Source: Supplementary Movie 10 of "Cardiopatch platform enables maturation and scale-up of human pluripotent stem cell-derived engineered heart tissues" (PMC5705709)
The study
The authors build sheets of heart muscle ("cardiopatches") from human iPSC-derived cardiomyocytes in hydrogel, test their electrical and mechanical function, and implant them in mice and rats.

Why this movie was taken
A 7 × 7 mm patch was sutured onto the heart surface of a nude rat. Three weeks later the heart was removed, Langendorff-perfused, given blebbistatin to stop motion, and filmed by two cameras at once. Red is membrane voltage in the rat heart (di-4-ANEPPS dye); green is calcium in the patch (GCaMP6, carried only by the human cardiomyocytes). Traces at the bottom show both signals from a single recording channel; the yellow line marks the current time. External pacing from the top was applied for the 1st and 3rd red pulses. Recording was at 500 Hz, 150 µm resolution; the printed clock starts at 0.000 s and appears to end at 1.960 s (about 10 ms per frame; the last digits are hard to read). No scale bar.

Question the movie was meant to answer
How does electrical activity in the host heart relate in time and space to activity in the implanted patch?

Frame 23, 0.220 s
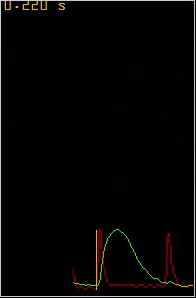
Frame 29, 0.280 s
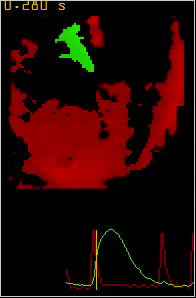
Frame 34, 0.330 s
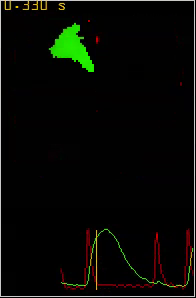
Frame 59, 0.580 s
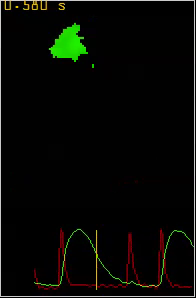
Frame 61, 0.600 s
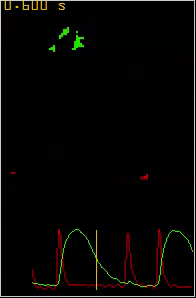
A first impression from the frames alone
The graft answers both stimulated beats and neither intrinsic host beat, although host depolarization covers its surroundings each time. Seen: patch calcium appears at about 0.27 s and 1.21 s after paced beats 1 and 3. It stays dark after beats 2 (0.87 s) and 4 (1.82 s), which depolarize essentially the whole visible surface. Its plotted rise starts almost with the paced host upstroke. Inference: the stimulus probably captures an electrically isolated graft directly. Paced and unpaced beats alternate, so 2:1 block or conduction that succeeds only along the paced route fits the same four beats. 2:1 block would need refractoriness beyond about 0.64 s, when calcium is already near its floor.

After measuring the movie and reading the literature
Human patch fires with pacer, not rat heart
In one rat heart, the visible part of a human heart-muscle patch lit up after both electrical stimuli (2 of 2) and stayed dark during the heart's own beats (0 of 2), which the source paper already explains by an electrode at the patch edge firing an electrically isolated patch directly.

What these pixels cannot test comes first: there is no remote pacing, no patch-only stimulation and no change of interval here, so the cause rests on the paper. What they do show is that in one heart the visible part of the human patch fires after 2 of 2 stimuli and 0 of 2 intrinsic host beats.

On paced beats the host wave enters from the top and covers the patch area at frames 24 and 117; patch calcium crosses the display threshold about five frames later and fills the displayed area by frames 30 and 123. On the two intrinsic beats host signal appears almost everywhere at once, covers the patch area fully for four or five frames, and no patch pixel reaches threshold. One measurement therefore finds the positives and rejects the negatives. The displayed green region is much smaller than a 7 mm patch, so 'whole graft' is too wide.

The preferred reading, direct capture of an isolated graft, is well supported. Figure 7d prints these beats as p and s, and Figure 7e starts both heart and patch maps at the electrode. The text reports failure of spontaneous and remote activation, and a 200-300 micrometre non-cardiac layer. Asked about intermittent coupling, the authors replied that the electrode sat at the patch edge and that paced beats cannot show coupling. Patches followed 1-2.5 Hz stimulation, so patch tissue should recover within 0.65 s. Block limited to a junction is not excluded by four alternating beats.

Three results do not help that reading. Patch pixels did not cross threshold in a top-to-bottom order: the middle and the left side were late on both beats, unlike the clean wave in Figure 7e. Timing by threshold at 10 ms steps is coarse, but the movie gives no independent proof of a wave leaving the electrode. The green trace also carries a bump of about 3% at the second host beat and a weaker shoulder at the fourth; I infer leaked host dye light, and a weak field effect is untestable here. Finally, the Results cite Movie 10 for failed remote pacing, which it does not contain.

Other movies could not test the finding. Independently, 0 of 6 epicardial patches coupled in infarcted rats, also behind scar; 2:1 to 4:1 entrainment is known in freshly implanted rabbit grafts, a different situation. The finding is real, ordinary for epicardial patches, and already published with its explanation.

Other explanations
1. 2:1 block or long refractoriness at a real host-graft junction. About 5%. For: the four beats strictly alternate; both failures come 0.65 s after a patch activation, the one measurable success about 0.93 s after one. Against: plotted calcium is back to roughly 4-7% of peak by then; patches followed 1-2.5 Hz stimulation and in vitro action potentials were about 424-445 ms. That argues against refractory patch tissue but does not exclude block in the junction alone.
2. Coupling only along the paced route. About 4%. For: intrinsic beats activate the surface almost at once, paced beats from the top. Against: remote pacing reportedly failed, but no such recording is shown here.
3. Spontaneous patch firing coinciding with stimuli. Under 1%. Against: similar short lag on 2 of 2 paced beats.
4. Display threshold hiding calcium on intrinsic beats. Under 1% for a full transient, since the unthresholded trace shows only about 3%. That trace is a single channel, so a response in undisplayed parts of the patch is not excluded.

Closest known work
PMC5705709 (source, opened): same recording, same result, same explanation; nothing of the main finding is left as new.
PMC4498815 (opened), nearest independent paper: 0 of 6 detected epicardial human ESC-cardiomyocyte patches coupled to infarcted rat hearts at 4 weeks (GCaMP3), with scar between. Same: uncoupled epicardial patch. Differs: infarcted hearts and ECG in place of host voltage mapping.
PMC12477673 (opened): tissues freshly implanted in rabbit hearts show intermittent entrainment at 2:1 to 4:1, delay 89 ± 50 ms, modelled as field-effect coupling across 25 micrometres. Nearest case for rival 1; acute and subepicardial.
PMC9007348 (not opened, abstract opening only): model of patch-host interaction.

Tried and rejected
The first patch mask took in the printed clock, traces and border; its footprint values were discarded and remade. Averaging the scrolling trace over many frames smeared it because the scroll is not exactly one pixel per frame; single frames were used. Looking for a top-to-bottom patch wave in the movie as independent proof of direct capture failed. Slow red patches at the lower corners between beats have no trace upstroke and were treated as baseline drift. No repeated or spliced frames seen.

